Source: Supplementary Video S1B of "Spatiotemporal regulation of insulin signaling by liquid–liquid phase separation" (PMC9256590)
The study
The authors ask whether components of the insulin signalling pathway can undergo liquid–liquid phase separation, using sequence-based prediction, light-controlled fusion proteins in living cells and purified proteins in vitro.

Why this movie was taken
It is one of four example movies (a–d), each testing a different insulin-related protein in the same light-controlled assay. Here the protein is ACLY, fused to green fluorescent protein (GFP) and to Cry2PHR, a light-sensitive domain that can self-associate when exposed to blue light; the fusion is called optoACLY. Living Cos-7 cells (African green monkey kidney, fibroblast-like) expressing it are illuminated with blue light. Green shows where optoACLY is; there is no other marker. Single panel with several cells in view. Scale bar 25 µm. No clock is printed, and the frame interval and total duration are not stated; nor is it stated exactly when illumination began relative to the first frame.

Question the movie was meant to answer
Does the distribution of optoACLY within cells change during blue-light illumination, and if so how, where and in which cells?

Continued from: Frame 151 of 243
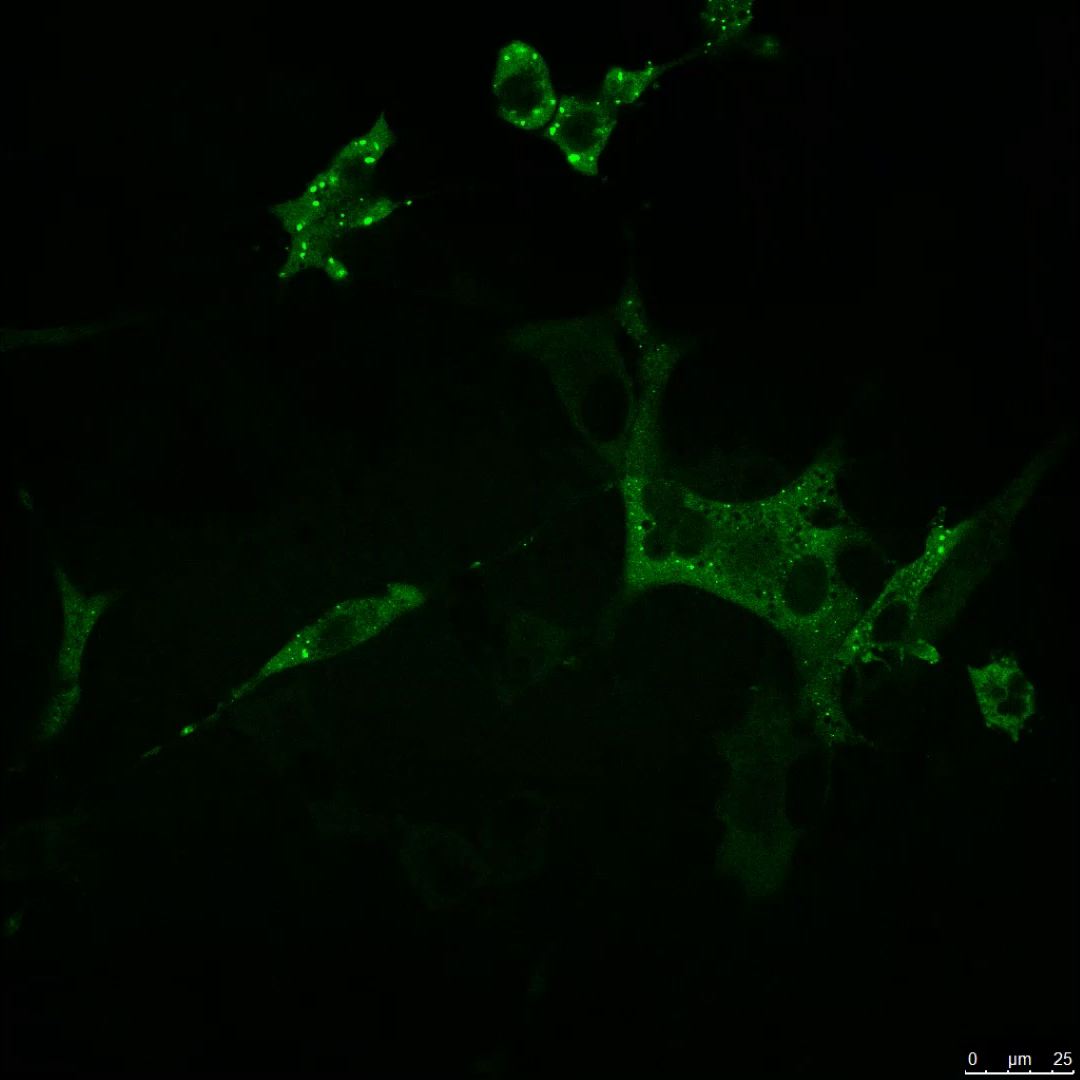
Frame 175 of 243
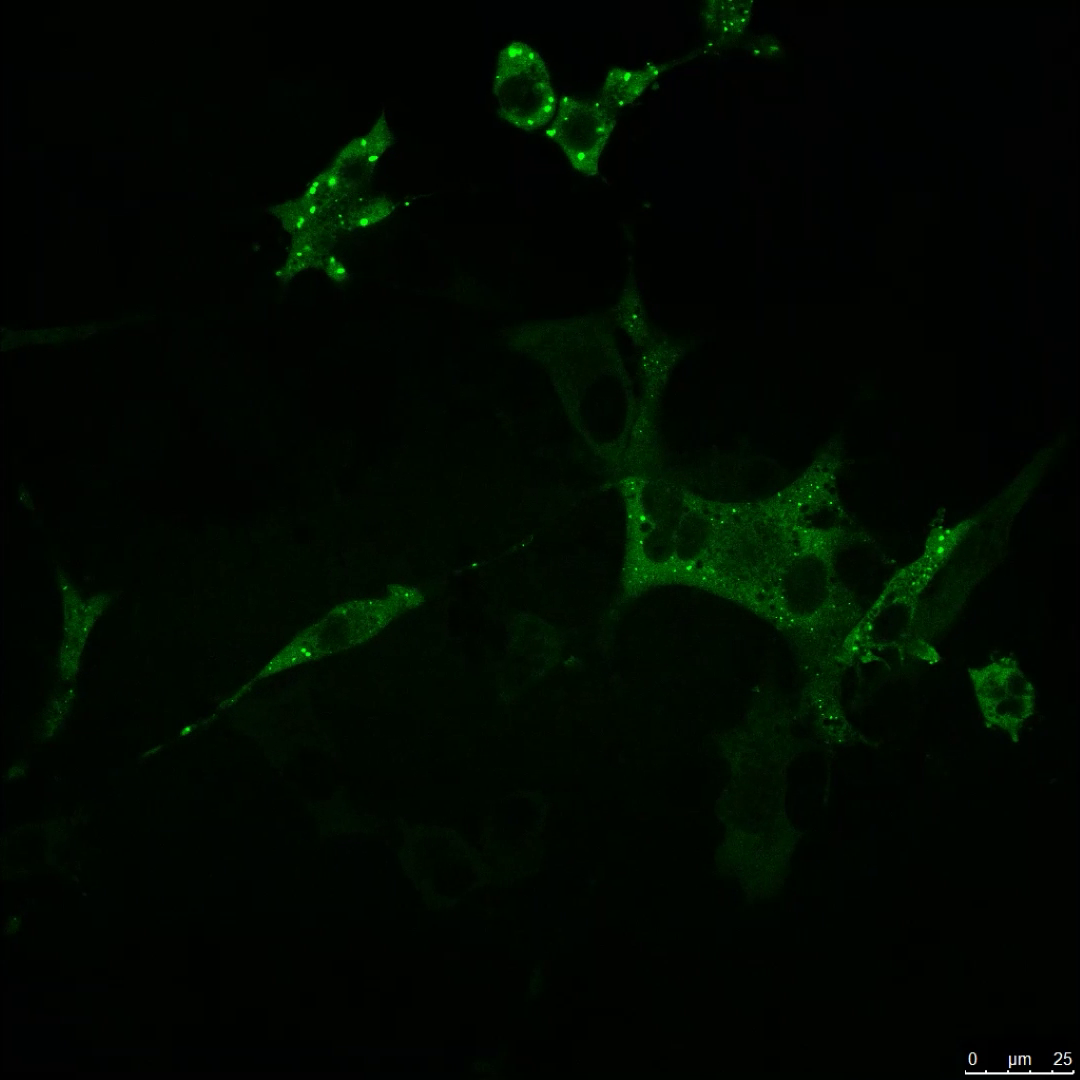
OptoACLY assembly in the large spread cell is shifting from making new clusters to enlarging existing ones. The number of bright puncta levels off, while the area they cover rises by about a fifth, with bolder puncta beside the vacuole-like voids and in the lower arm. Growing clusters are probably drawing in free ACLY tetramers and smaller clusters. The protein between them dims by only a few per cent, within what focus could cause, so much stays diffuse and no clear depletion can be claimed.

The slower cells are still gaining puncta: in the branched cell the bright ones nearly double in number and area, mostly near its top, and the forked cell now carries distinct, bold puncta in one prong and along its edge. The dim triangular cell remains smooth, still consistent with a concentration threshold. The spindle-shaped cell keeps puncta in its body and again shows one in its blunt end, so the earlier disappearance there need not have been dissolution.

Large rounded assemblies persist in the compact cells, and nuclear areas still lack puncta.

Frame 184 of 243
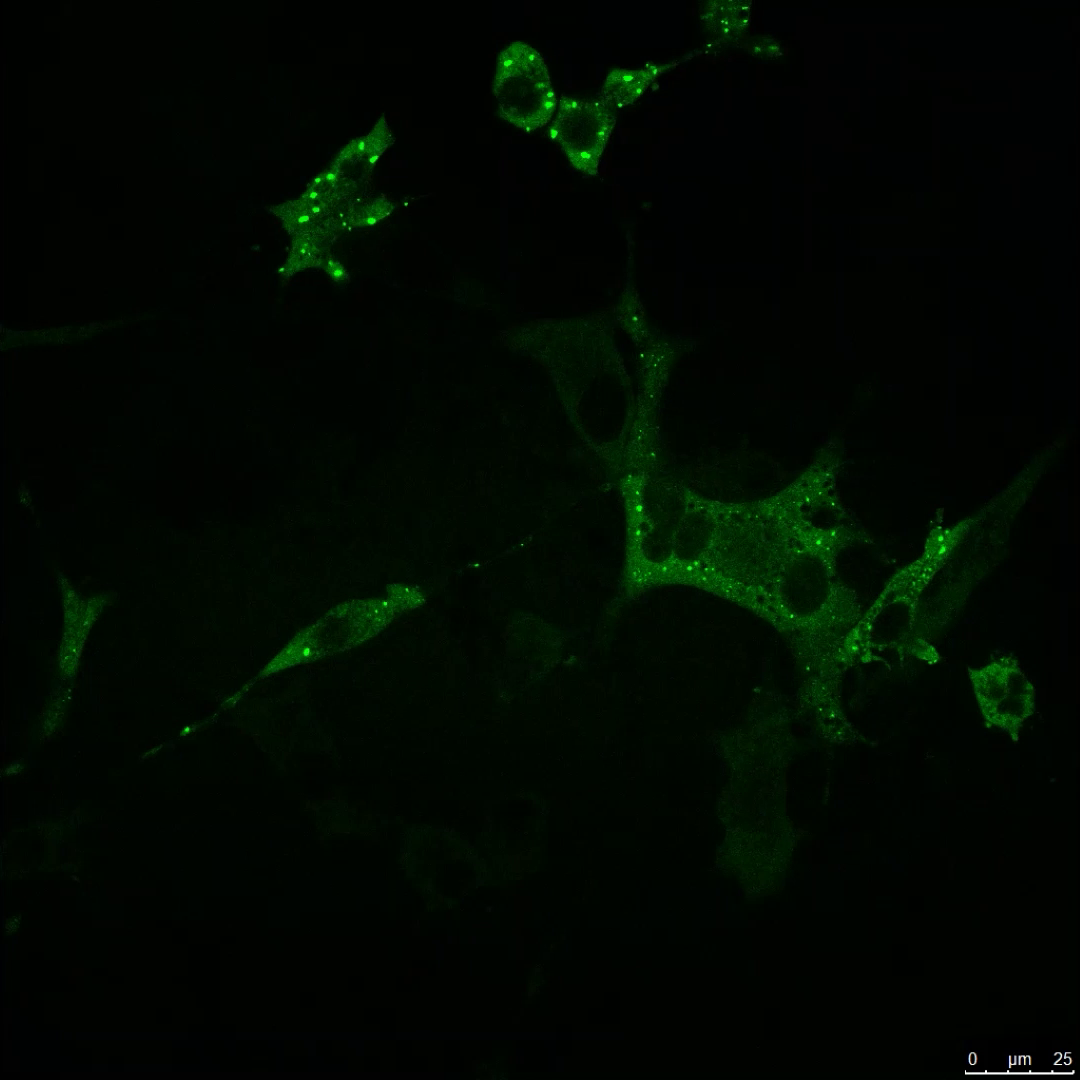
OptoACLY condensates now show their clearest coalescence. In the spindle-shaped cell's body, two similar puncta approach, touch and over a few scans become one elongated and then more compact punctum by frame 184. The single body holds nearly as much signal as the two together, which fits fusion better than loss of one from the focal plane and suggests that these assemblies can flow, if slowly.

Elsewhere the condensates are mostly maintained and rearranged. In the large spread cell, puncta along the left arm, the lower margin and beside a nucleus-like compartment change position and some look bolder, so they probably remain mobile in the cytoplasm and may still be recruiting ACLY tetramers, while the dispersed pool stays as strong as before. The forked cell keeps a few bold puncta near its base, with its upper prong less punctate, so its clusters are moving or changing focus rather than dissolving. The triangular cell stays diffuse.

In the upper-left group, two rounded assemblies that abut at the start of the interval are separate again by its end, so contact does not always lead to fusion there. Nuclear areas still lack puncta.

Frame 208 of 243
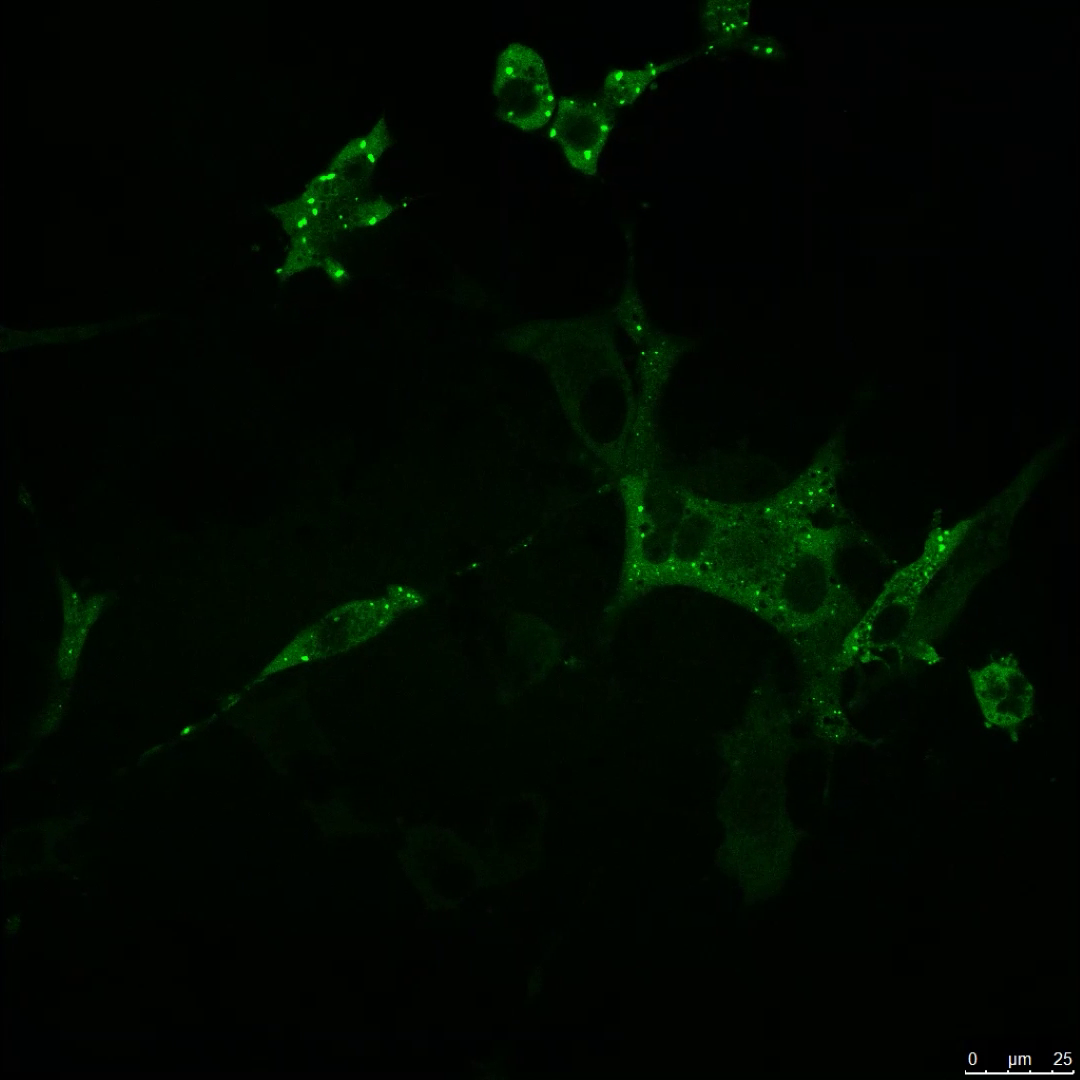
OptoACLY condensates keep rearranging and slowly enlarging, with no sign of the system reversing. In the upper-left group, two neighbouring assemblies come into contact near frame 199 and now lie end to end as one elongated body. Its signal equals the sum of the two, but it has grown longer rather than rounding up. Droplets that touch without mixing, or stick as viscous or gel-like bodies, would look like this; fast liquid fusion would not. In the small lobe of the uppermost cell, the same two puncta sharpen, which may be focus or growth.

The large spread cell keeps about the same number of puncta, but they cover slightly more area, including in its upper arm among the vacuole-like voids, while its dispersed pool remains strong. The branched cell keeps its puncta, and those near its top become bolder. The forked cell now shows two or three bold puncta, so it has responded clearly, though late.

In the spindle-shaped cell, several puncta sharpen in the blunt end while the dominant body punctum, now at the cell's edge, looks dimmer and more elongated, probably through focus or shape change. The triangular cell remains diffuse, and nuclear areas still lack puncta.

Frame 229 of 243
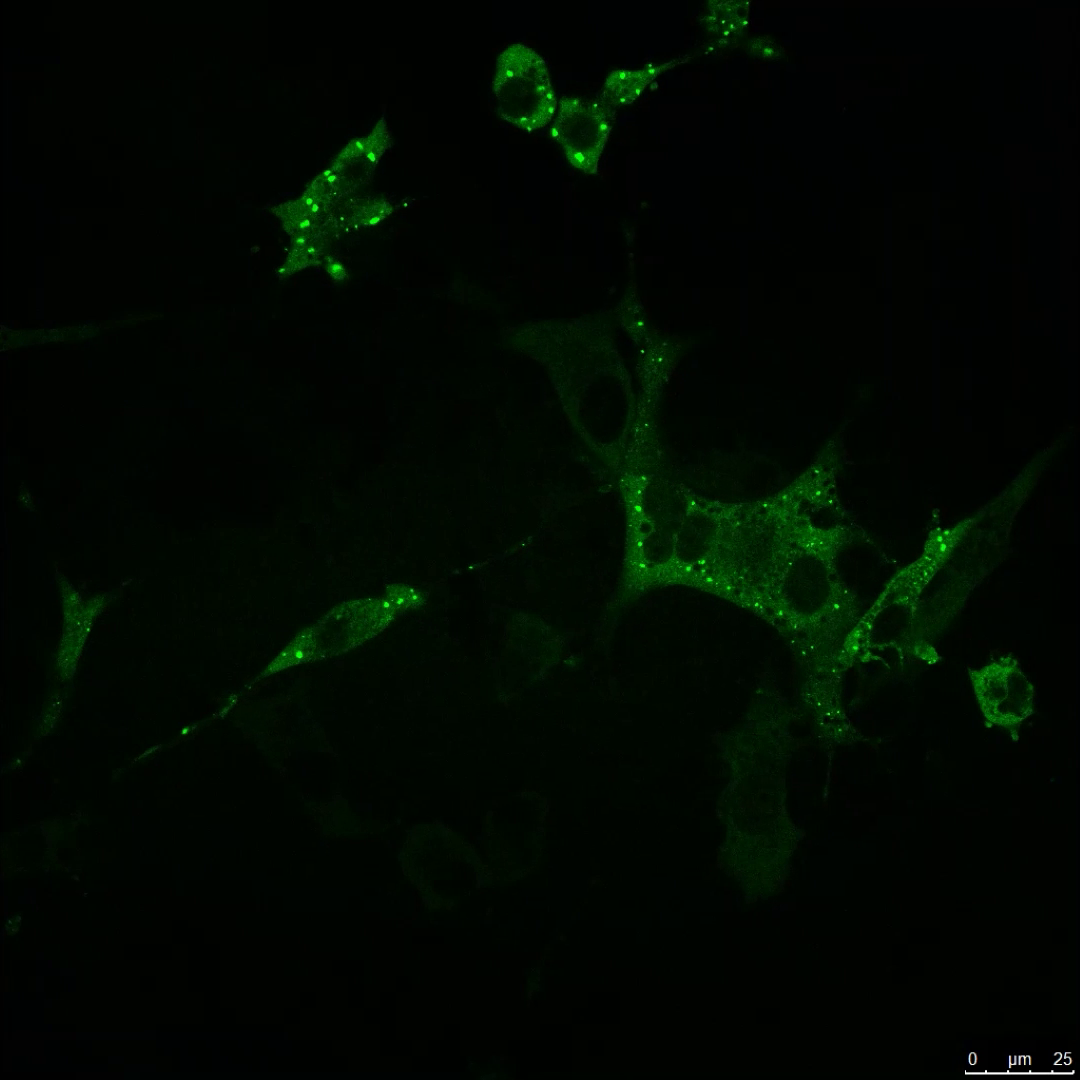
OptoACLY condensates continue to enlarge slowly on top of steady movement, and the response still reaches no new cells. In the large spread cell, the number of puncta stays the same but the area they cover grows by about a fifth, as those in the left arm and along the lower margin become bolder and shift position. The diffuse pool remains strong, so assembly is still partial. Some puncta lie near the round void in the left arm, but the rim around that void is simply the cytoplasm between it and the neighbouring compartment and has been there throughout, so nothing shows that clusters gather on its surface.

In the upper-left group, the elongated body turns out to be two assemblies still in contact: they pivot around each other, look compact when seen end on, and remain two separate lobes. Contact has therefore lasted many scans without coalescence, as expected for viscous or partly solid assemblies, or for bodies held together without a shared interface.

The spindle-shaped cell's body punctum is large and bright again as a smaller neighbour joins it, so merging and a return to focus may both contribute. One of the two puncta in the uppermost cell's small lobe is no longer visible. The branched and forked cells keep bold puncta, while the triangular cell stays diffuse and nuclear areas remain free of puncta.

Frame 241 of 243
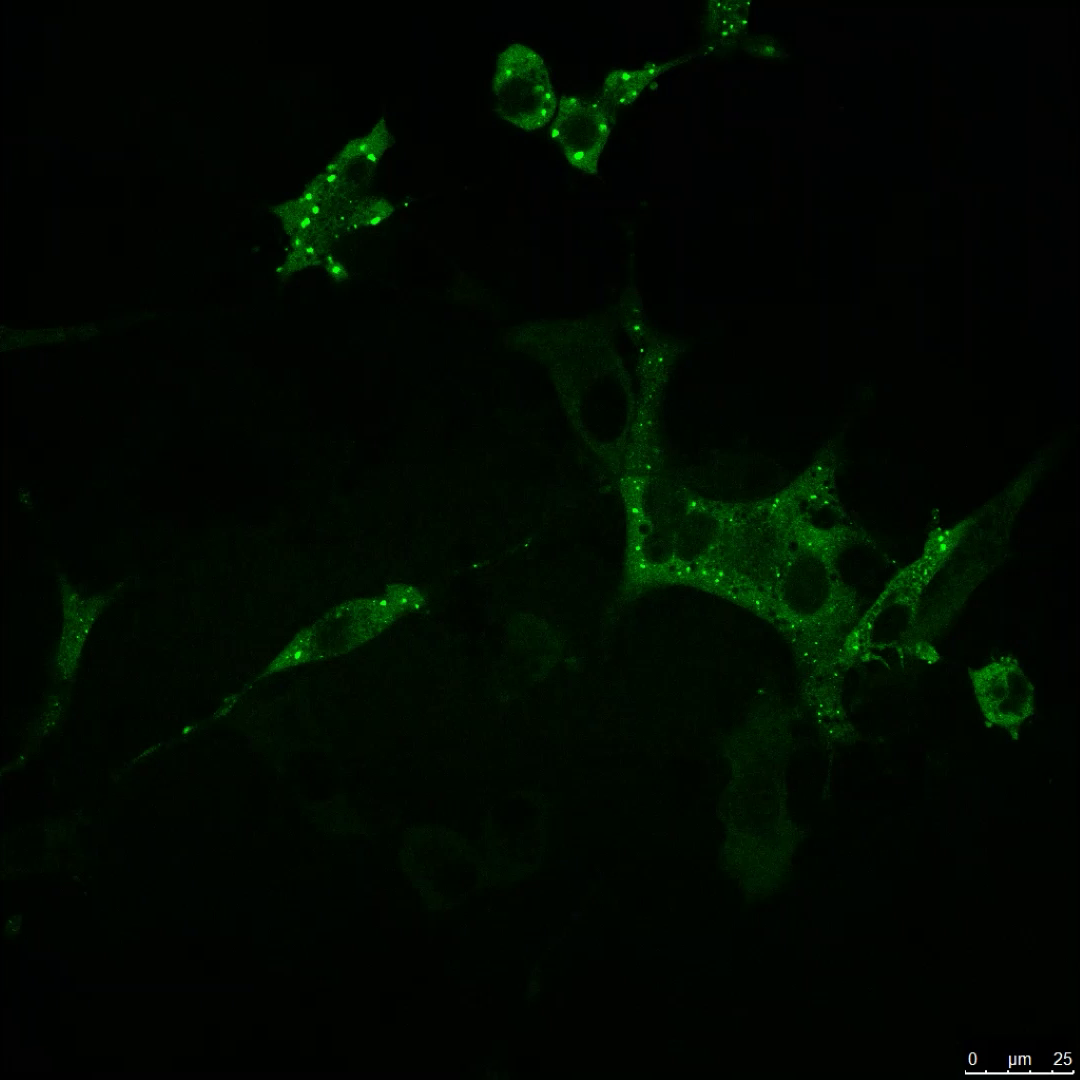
OptoACLY has settled into a slowly rearranging mixture of cytoplasmic condensates and dispersed protein, with no clear net growth over this short interval. In the large spread cell, puncta persist along the lower margin and in the left arm while shifting position, and the diffuse pool stays strong. Assembly and loss are probably close to balance, or further coarsening is too slow to see here.

In the upper-left group, the two assemblies that had been touching move apart again as two distinct bodies. They had not fused, so these large assemblies can stay in contact for a long time without mixing, or were held side by side by something else.

The forked cell keeps its bold puncta among finer specks. The triangular cell stays smooth and nuclear areas remain free of puncta.

Across the movie, initially diffuse cells formed cytoplasmic puncta with different delays, as expected if light-activated Cry2PHR links ACLY tetramers. A few assemblies coalesced while others touched and parted. However, without a dark or Cry2PHR-only control, or recovery after illumination, it cannot separate ACLY's contribution from Cry2PHR's or prove that the condensates are liquid.

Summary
ACLY forms homotetramers (PMC10115795). In optoACLY each tetramer should carry several Cry2PHR domains, so blue light can probably link tetramers into larger networks; in other work, oligomeric partners make Cry2PHR cluster more efficiently (PMC5482817). At frame 1, most spread or elongated cells held optoACLY diffusely in the cytoplasm, whereas the compact upper cells and the thin cell beside the spread one already had puncta. In the upper-left group, bright puncta fell by about a third in number between frames 1 and 79, leaving larger, rounded assemblies. Fine puncta appeared in the large spread cell and the spindle-shaped cell at about the same time, from roughly frame 60, then in the branched cell by about frame 109 and in the forked cell by about frame 151. In the spread cell, bright puncta multiplied about tenfold or more until roughly frame 151; their number then levelled off while the area they covered nearly doubled, so nucleation gave way to growth. Even so, its diffuse pool showed no measurable loss. The dim triangular cell stayed smooth and nuclear areas stayed free of puncta. A few mergers could be followed, in the tip of an upper cell and in the spindle-shaped cell, but other assemblies touched and parted. Real times are unknown.

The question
Yes: optoACLY moves partly from a diffuse state into cytoplasmic puncta. Comparing frames 1, 79, 151 and 241 shows this clearly in the large spread, spindle-shaped and branched cells, and later in the forked cell. The compact upper cells already had puncta, so they show coarsening rather than onset, and the triangular cell does not visibly respond. The movie answers how, where and in which cells clearly, but the role of light only partly: illumination onset is unknown, and no dark or Cry2PHR-only control is shown. The companion movies of other proteins in the same assay also contain cells that are punctate from the first frame, and puncta build up in some of them too, so neither behaviour is peculiar to ACLY. Liquidity is supported by the few mergers but remains unproven without recovery after bleaching or reversal in the dark.

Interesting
1. Compact upper cells form a few large assemblies, while the spread cell forms many small ones. The thin cell is different again: it also begins with puncta, but gains more of them without clear enlargement. Higher concentration, a smaller volume in which clusters meet, or cell stress could explain the contrast. The difference is clear; its cause is uncertain. Sorting cells by calibrated expression and volume, with viability and stress markers, would separate these explanations.

2. The bright, ragged compact cell near the thin cell stays granular and forms no comparable large, rounded puncta, so brightness alone does not predict the outcome. Its cytoplasm, divided by large dark compartments, may be crowded or damaged, or its optoACLY less free to move. I am moderately confident, since a single optical section could miss puncta. Z-stacks, viability dyes and bleaching recovery would test this.

3. Contact between assemblies has two outcomes. In the spindle-shaped cell two puncta merge near frames 173 to 185 with most of their combined signal kept, yet in the upper-left group two large assemblies touch from about frame 199 to 230, pivot, and separate again. Older or denser assemblies may have become more viscous or gel-like, or the pair may only overlap in depth. I am fairly confident of the behaviour and unsure of the cause. Bleaching recovery on young and old assemblies, with fast z-stacks, would test it.

